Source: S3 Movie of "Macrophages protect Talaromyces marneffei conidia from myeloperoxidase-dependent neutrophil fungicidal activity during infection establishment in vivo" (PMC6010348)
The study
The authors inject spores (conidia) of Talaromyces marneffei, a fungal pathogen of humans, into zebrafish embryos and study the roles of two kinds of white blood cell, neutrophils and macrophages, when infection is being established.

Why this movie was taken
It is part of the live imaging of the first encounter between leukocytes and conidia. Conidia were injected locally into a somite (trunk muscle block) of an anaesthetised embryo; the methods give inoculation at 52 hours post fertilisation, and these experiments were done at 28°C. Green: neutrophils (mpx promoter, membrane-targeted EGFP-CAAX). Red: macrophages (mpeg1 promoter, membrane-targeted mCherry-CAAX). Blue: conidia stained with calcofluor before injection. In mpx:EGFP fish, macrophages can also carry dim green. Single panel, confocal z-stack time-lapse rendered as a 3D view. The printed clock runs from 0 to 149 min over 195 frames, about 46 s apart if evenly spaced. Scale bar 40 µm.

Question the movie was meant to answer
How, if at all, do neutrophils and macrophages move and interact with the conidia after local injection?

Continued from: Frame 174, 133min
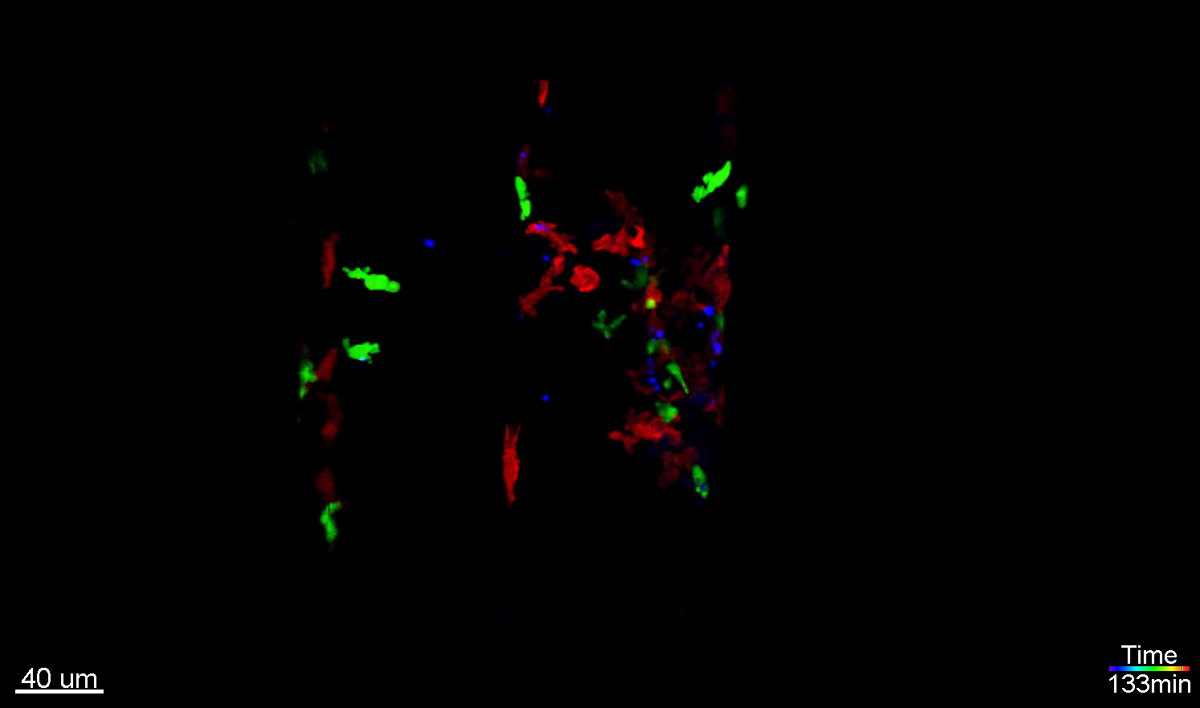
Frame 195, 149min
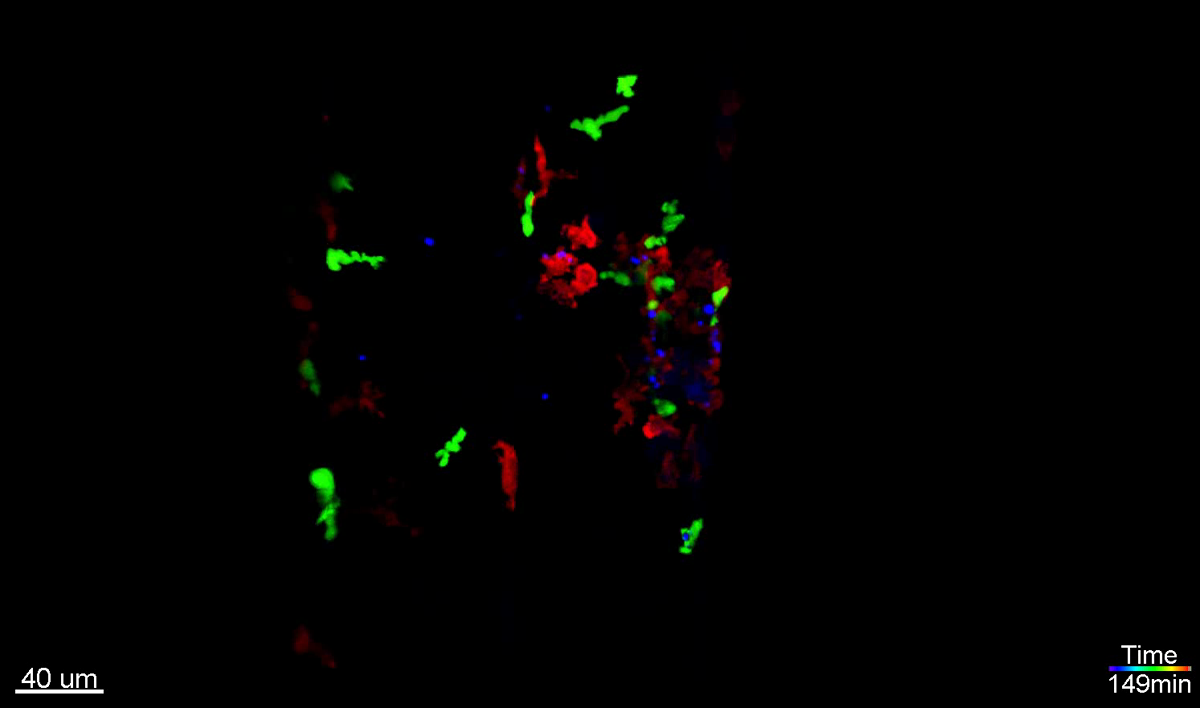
Macrophages end the movie holding conidia in a tight knot beside the larger group, while neutrophils remain mobile visitors. A neutrophil touches the upper-cluster macrophage's tip at about 135–138 min and separates. The macrophage then shortens by 141 min and rounds up among its neighbours, keeping several calcofluor spots within its outline, which favours retained phagosomal cargo.

The cargo-bearing neutrophil moves another 25 µm or so outward with its calcofluor. It could spread a conidium as well as contain it, but the spore's viability is unknown. Another neutrophil leaves an isolated spore it had overlapped and crawls about 60 µm inward. Traffic continues, with one neutrophil reaching the clump as another departs.

The compact mpx body persists against mCherry without obvious shrinkage, so efferocytosis stays unproven. The spore left behind at the upper cluster shifts another 7 µm with its dim macrophage, adding to the case for uptake, yet the lone central spore is still exposed. By the end, both phagocytes probably internalise conidia, but contact alone does not predict uptake.

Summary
Neutrophils and macrophages find conidia by crawling, sample them by touch, and only sometimes keep them. Fungal products, damaged muscle and leukocyte signals could all guide them; the movie cannot separate these. At 0 min, most conidia lie apart from scattered phagocytes. By 2–14 min, central neutrophils drift toward the conidia-rich side at about 3–4 µm/min on average, with bursts near 10 µm/min, while macrophages extend processes and then their bodies onto spores. Most early contacts are reversible. Probable uptake starts at about 15–19 min: a lobed neutrophil takes calcofluor into its outline and by 30 min carries it away, while macrophages cover spores at the upper cluster and larger group. From 24 min one spore moves in mCherry for over 80 min, in excursions of up to 25 µm, and from about 28 min the upper-cluster macrophage carries others. Neutrophil drift fades after about 24 min; their share near the spores peaks at about 60–70 min, with a brief knot at 67–68 min, then falls. The macrophage share rises from about a tenth to about 40% of visible mCherry by 45 min and stays near that level. By 149 min several macrophages form a knot holding calcofluor, while a neutrophil carries a conidium outward.

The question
The movie answers this partly. It clearly shows that both cell types move to conidia and touch them: neutrophils make fast, repeated visits (11, 37 and 90 min), while macrophages move more slowly on the whole and accumulate around the spores. Uptake by both is probable, because calcofluor travels with a neutrophil (30, 48 and 149 min) and with macrophages (24–110 min at the larger group, 28–35 and 95–106 min at the upper cluster). The paper's close views of two of these encounters (S1 and S2 Movies) are labelled by the authors as phagocytosis. The projection itself cannot separate phagosomal spores from surface-bound ones, and crowding interrupts cell tracks. I saw no proven handover; one spore crosses a neutrophil's outline at 20–23 min and ends in a macrophage, but mCherry already covered it at 19 min. With one embryo and no mock injection, the movie cannot show that conidia cause the recruitment, which cell dominates uptake, or whether spores die.

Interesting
1. Some isolated conidia stay exposed to the end, although phagocytes repeatedly touch the lone central one. Grouped spores may give a stronger signal, or isolated ones may lie at another depth or be poorly recognised. Persistence is clear; the cause is a guess. Inject singles or clumps, with and without wall-sugar masking, and score uptake in 3D.

2. A neutrophil, probably the lobed one throughout, carries calcofluor for most of the movie, beside macrophages for long spells, without visible handover, and moves outward after 117 min. Neutrophil-to-macrophage transfer is described for this fungus in zebrafish (PMC6746390), so contact does not guarantee it. Transport is likely; internalisation is less certain. Photoconvert single neutrophils, track them in 3D, and use a fungal viability reporter and phagosome marker.

3. Macrophages form a compact knot with several calcofluor spots by 149 min. This could be the start of an organised aggregate or a passing encounter. In zebrafish infected with a bacterium, neutrophil LTB4 drives macrophage aggregation (PMC5489177); whether it acts here is a guess. Image for days, compare inert beads, and test whether depleting neutrophils or blocking LTB4 changes it.

